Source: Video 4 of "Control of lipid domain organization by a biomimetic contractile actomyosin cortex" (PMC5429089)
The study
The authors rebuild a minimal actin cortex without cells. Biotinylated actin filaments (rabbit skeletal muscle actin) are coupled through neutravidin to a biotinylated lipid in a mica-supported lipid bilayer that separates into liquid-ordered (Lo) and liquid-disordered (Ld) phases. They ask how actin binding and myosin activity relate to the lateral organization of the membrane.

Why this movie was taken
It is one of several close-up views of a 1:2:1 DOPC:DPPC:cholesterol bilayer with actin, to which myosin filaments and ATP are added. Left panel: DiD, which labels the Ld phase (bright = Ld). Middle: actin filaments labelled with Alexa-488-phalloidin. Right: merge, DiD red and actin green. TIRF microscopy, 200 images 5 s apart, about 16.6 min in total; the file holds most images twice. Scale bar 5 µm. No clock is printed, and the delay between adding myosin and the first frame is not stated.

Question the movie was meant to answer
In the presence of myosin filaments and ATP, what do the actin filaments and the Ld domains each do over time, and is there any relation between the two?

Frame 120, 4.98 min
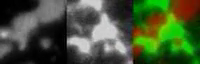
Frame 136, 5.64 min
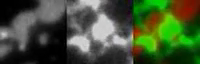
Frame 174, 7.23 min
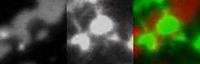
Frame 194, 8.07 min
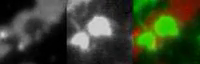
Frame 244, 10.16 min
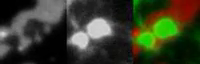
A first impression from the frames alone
One actin strand spans Ld for about 5 min without indenting it, while the shortening wedge nearby remodels the Ld edge. Seen: a narrow actin strand lies over DiD-bright membrane from about 5 to 10.5 min, and no obvious DiD-poor track or notch forms beneath its span. It then retracts into the mass and DiD there looks unchanged. Over the same period the thicker, shortening wedge and the compact masses come to overlie DiD-poor membrane. A diagonal actin line already crosses this part of the band in the first frames, so the later strand may descend from it, but continuity is not proven. Inference: actin crossing Ld, even under probable tension, is not enough to reorganise the lipids. Tether density, or net filament movement that carries tethered Lo lipids, may be required. This serves as a partial internal comparison within the movie.

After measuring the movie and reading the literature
Actin strand does mark the membrane it crosses
A thin actin strand thought to cross a fluid membrane patch without affecting it in fact lies on a faint dark groove that was already there, so it is not a clean example of actin failing to reorganise lipids.

What cannot be tested first: tether number, tension and height of the strand were not imaged, and no movie lacks myosin. All claims about the strand rest on one strand.

The first reader saw a thin actin strand cross a fluid (Ld) band for about five minutes without marking it, while a thicker wedge reshaped the band, and inferred that crossing Ld is not enough to reorganise lipids. The strand is real, a line is present there from frame 1, and the wedge does remodel Ld.

The key negative fails for this strand. It enters at a re-entrant corner of the Ld edge that exists from the start. DiD has a minimum on the strand, averaging 18% about halfway in and 11% further in, against at most 2.3% on strand-free Ld and 0-4% predicted from outline blur. The separately encoded Video 1, which contains the same field, shows it too. Strand and dip shift sideways together near frames 70-83. The first reader named a tracking dip as refutation. DiD is also not unchanged after retraction: beside the old base it falls from about 0.85 to 0.55 of reference as actin compacts there.

Corner shape alone is a weak explanation. In Video 1, an excess dip inward of a re-entrant corner was found at 0 of 46 low-actin and 7 of 46 high-actin corners at 15 s, and 4 of 54 versus 23 of 54 at 200 s.

Some results point the other way. No new notch forms: the dip shallows over time. The left Ld lobe moved together with the strand, and the dip led slightly. Most thin ridges in Video 1 show no dip above 3% (16 of 40 do at 200 s, random placements 14%), and Videos 4 and 2 offer too few ridges. So actin crossing Ld without a visible track may be common elsewhere; this strand is simply a poor example, and a track below about 30 nm could not be seen reliably.

The source paper already gives the relevant physics: Lo-preferring tethers, deformation at actin sites, and deformation when filaments are dragged over Ld, with no domain effect at low tether density. Fig 3D shows this movie without discussing the strand. The nearest opened paper, Honigmann et al., found the same tether lipid makes actin and Ld anticorrelate.

Inference, not shown: the groove is Lo and tethers hold it. Interest is low.

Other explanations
1. Boundary geometry alone (a cusp between two Ld lobes). For: cusp present from frame 1, left lobe moved together with it, dip led slightly. Against: outline blur predicts almost no dip at y28-30, and low-actin corners elsewhere rarely have one. About 20%.
2. First reader: actin crosses Ld without affecting it, so tether density or net movement is needed. For: most thin ridges in Video 1 show no dip above 3%, so crossing without a VISIBLE track may well occur; no new notch formed here. Against: this particular strand meets the stated refuter. No tether or tension data. As a reading of this strand about 7%.
3. Strand untethered above the membrane. Against: dip and joint shift; not excluded for the inner end. About 10% for part of its length.
4. Optical or encoding artefact. Two encodes agree, channels were interleaved and bead-aligned, bleed-through would brighten DiD. Under 5%.

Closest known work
Nearest: PMC3957580 (opened in passages): actin on supported ternary membranes; the Lo-preferring pin DSPE-PEG-biotin makes the Ld marker anticorrelate with actin (PCC -0.37), the Ld-preferring DOPE-biotin makes it correlate (+0.55). Same tether lipid, same sign; differs in STED imaging and no myosin contraction. PMC5429089 (opened, source): same movie, boundary deformation at actin sites, dragging of Lo-preferring anchors; differs in not analysing a thin, nearly static strand. Left as new: only a time-resolved example of one strand and one dip. PMC7846802 and PMC9999349 seen only as search results, not opened. Köster et al. 2016, cited by the source, was not returned by my searches and not read.

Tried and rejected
Row-wise ridge tracking failed next to saturated masses. Unmasked high-pass correlation was contaminated by domain edges; the masked version with a shifted-map null was r -0.10 to -0.63 in Video 1, but in the deepest Video 2 pixels inside the null. Ridge-versus-flank test: weak, a minority effect in Video 1 and too few ridges in Videos 4 and 2. Conversion to Lo falls late even under bright actin (0.5% at 500 s), consistent with motion mattering, but late pixels are survivors. Distant edges show no drift. Tests that cannot be run here: tether or neutravidin imaging, strand cutting, tension, no-myosin movie. One script failed on import.

